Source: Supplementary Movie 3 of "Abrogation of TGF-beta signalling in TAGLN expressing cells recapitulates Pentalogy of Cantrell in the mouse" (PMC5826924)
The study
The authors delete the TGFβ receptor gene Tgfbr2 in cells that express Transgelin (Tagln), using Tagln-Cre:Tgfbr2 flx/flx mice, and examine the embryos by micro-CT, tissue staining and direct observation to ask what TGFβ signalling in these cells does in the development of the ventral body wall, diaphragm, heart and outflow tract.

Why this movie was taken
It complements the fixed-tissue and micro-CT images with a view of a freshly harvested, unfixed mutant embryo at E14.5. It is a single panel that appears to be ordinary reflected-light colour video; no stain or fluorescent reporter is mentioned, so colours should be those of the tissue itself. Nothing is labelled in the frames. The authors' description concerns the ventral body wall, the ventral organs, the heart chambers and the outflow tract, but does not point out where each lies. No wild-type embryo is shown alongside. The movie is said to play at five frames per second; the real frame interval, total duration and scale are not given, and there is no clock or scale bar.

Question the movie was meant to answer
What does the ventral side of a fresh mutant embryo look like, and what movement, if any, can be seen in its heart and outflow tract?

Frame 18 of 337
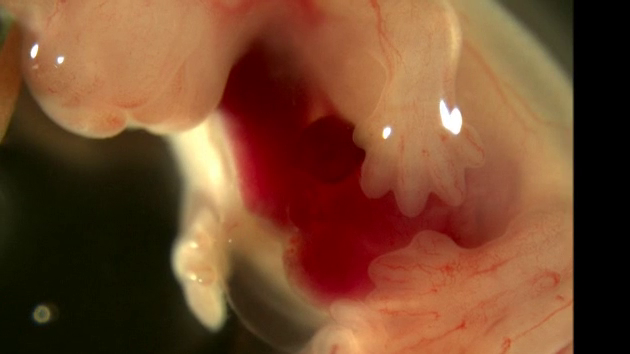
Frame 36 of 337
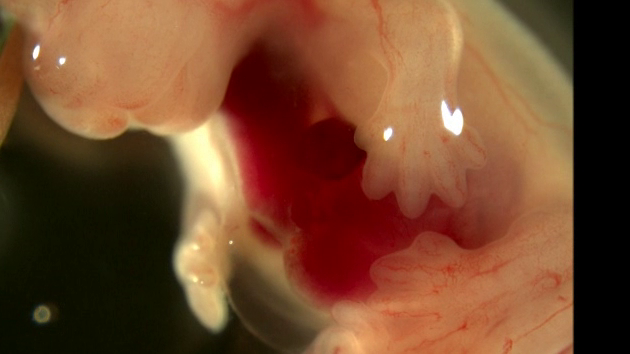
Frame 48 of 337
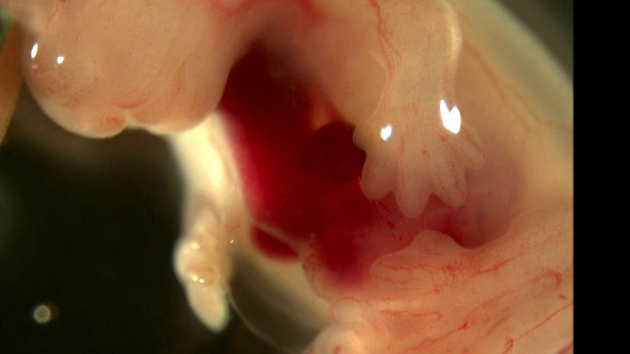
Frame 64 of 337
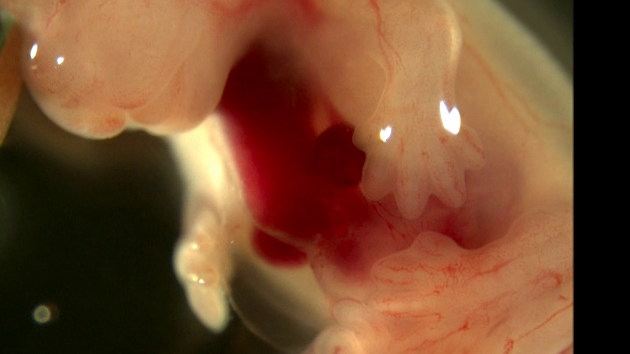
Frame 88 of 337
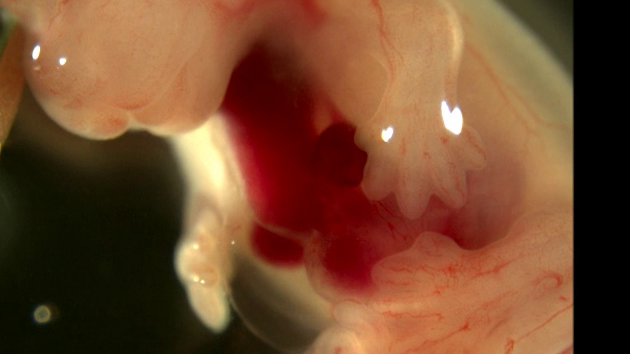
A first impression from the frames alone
Dark lobe widens when the far-side atrium empties and never visibly ejects. Seen: the lobe shows its broadest, clearest round outline while the atrial sliver is small or absent (about frames 113-144, 211-240, 323-336). It is narrower and partly tucked behind the digits during ventricular contraction (58-77, 172-182, 269-284), with no clear paling. Known: the two atrial appendages flank the outflow tract, and the atria communicate before birth. Inference: it could be the opposite atrial appendage, passively distended when its partner contracts. That would mean left-right atrial dissociation or a stretched, poorly contracting chamber. Alternatively, heart displacement toward the digits may hide part of a lobe of constant volume.

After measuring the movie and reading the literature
Near-side heart lobe fills, then shrinks
In one mutant mouse embryo, a dark blood-filled lobe beside the near paw swells at about the time a far-side chamber (probably the other atrium) empties, then shrinks again before the ventricle squeezes, so it does not stay stretched as first thought.

What cannot be tested comes first: the movie does not identify the lobe, show whether its wall contracts, or provide a wild-type control, temperature or true frame rate. It is one embryo and about three beats.

The first reader saw a dark round lobe beside the near paw that looked broadest when the far-side atrium was empty, and suggested a stretched atrium or left-right dissociation, with covering by the digits as the rival.

The file is 68 distinct images, about 21 per beat. I registered them to the near hand and fitted the lobe edge that the digits never cover. The lobe's projected size truly changes: radius rises from about 31 to 36, 37 and 34 px in 3 of 3 recorded rises, and the uncovered vertical chord agrees. Bootstrap intervals do not overlap and highlight spacing on the hand varies by under 1% SD. Covering explains only the extra narrowing in ventricular contraction, when the lobe slides about 14 px behind the digits.

The swelling overlaps far-crescent emptying in 3 of 3 beats. But the lobe does not stay full: it returns to minimum in 3 of 3 fully recorded falls, a fourth being cut off. In the two complete beats it falls 4.5 and 4.2 images after the crescent and 4.9 and 7.1 images before ventricular systole. 'Never visibly ejects' is therefore wrong; paling was a poor test, because the lobe is nearly opaque.

Some measurements resist a neat story. The lobe's half-rise slightly precedes the crescent's half-fall, ventricular refilling overlaps both, and the level cross-correlation has the opposite sign to the fall lag. So coincidence is seen; transfer of blood from far to near chamber is not. The crescent may partly slide behind the heart.

The likeliest reading is an ordinary sequence: far, probably right, atrium; near, probably left, appendage; then ventricle. The main rival comes from the paper's own anatomy: dilated caval veins, with a rounded structure near the left subclavian vein in Fig. S4b that is missing where the left SVC is removed in S4c, though S4g,h leave this open. A vein stretched by atrial backflow would behave alike. Rocking of a non-spherical lobe is a smaller rival.

The paper neither labels nor times the lobe; its text says 'independently' and its legend 'synchronous'. In these few beats the motion is ordered. Figure 4, which includes the dilated SVC, was not opened. A mutation-specific atrial delay is not excluded but is untestable here. The result is a modest, mostly physiological correction.

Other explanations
1. Dilated left superior caval/subclavian vein, stretched by backflow during atrial contraction, then recoiling: about 27%. For: the paper reports grossly dilated central veins; Fig. S4b shows a rounded ball left of the outflow tract above the LV near the LSCV label, absent in S4c, whose legend says the left SVC was removed. Timing would look the same. Against: S4g,h show a large unlabelled chamber in front of the separately labelled LSCV. Other, fixed embryos.
2. Rotation of a non-spherical lobe of constant volume as the heart rocks: about 6%. Single view, so not excluded. Against: radius is already minimal before ventricular systole and stays near it through the largest displacement.
3. Stretched, non-contracting atrial wall with passive recoil (nearest to the first reader): about 5%. It must still empty in each complete beat.
4. Outflow tract or ventricular pouch: about 4%. It should swell in ejection or shrink with the ventricle; it does neither.
5. Left-right dissociation, covering alone, or scale/registration error: about 3% together. Far-then-near order held in 3 of 3 beats and near-then-ventricle in 2 of 2; uncovered chord changes; highlight spacing SD 0.8%. Three beats cannot exclude intermittent dissociation.

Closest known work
Nearest opened: PMC5826924 (source): same movie; says atria and ventricles contract; no lobe, no left-right timing. Left as new: only the measured size cycle of this lobe and its order relative to the far crescent and ventricle, in one embryo.
PMC13314122 (opened): adult mouse atria conduct right to left along Bachmann's bundle, and cutting it delays the left atrium. Same direction of sequence if our side assignment is right; differs: adult, electrical, not this mutant.
PMC5612253 (opened by keyword; same group, 2017): same mutant; passages found hold no beating-heart analysis.
PMC7712379 (not opened; abstract): OCT of beating embryonic mouse hearts, a method for this kind of measurement.
PMC8228640 (not opened; opening text): fetal right-to-left atrial flow through the foramen ovale.
Eight searches were made; absence of a closer paper is not proof.

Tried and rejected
Connected-component crescent area and crescent thickness failed; replaced by a dark-pixel count. Level cross-correlation peaked at -2 images, against the sign of the fall lag; probably because the crescent stays empty while the lobe is already shrinking, but it counts against a simple cause-and-effect reading. Derivative cross-correlation in a check used the failed crescent measure and is void. Mean redness in the lobe was dropped as a volume measure (near-opaque). Fixed 3D movies cannot test motion.

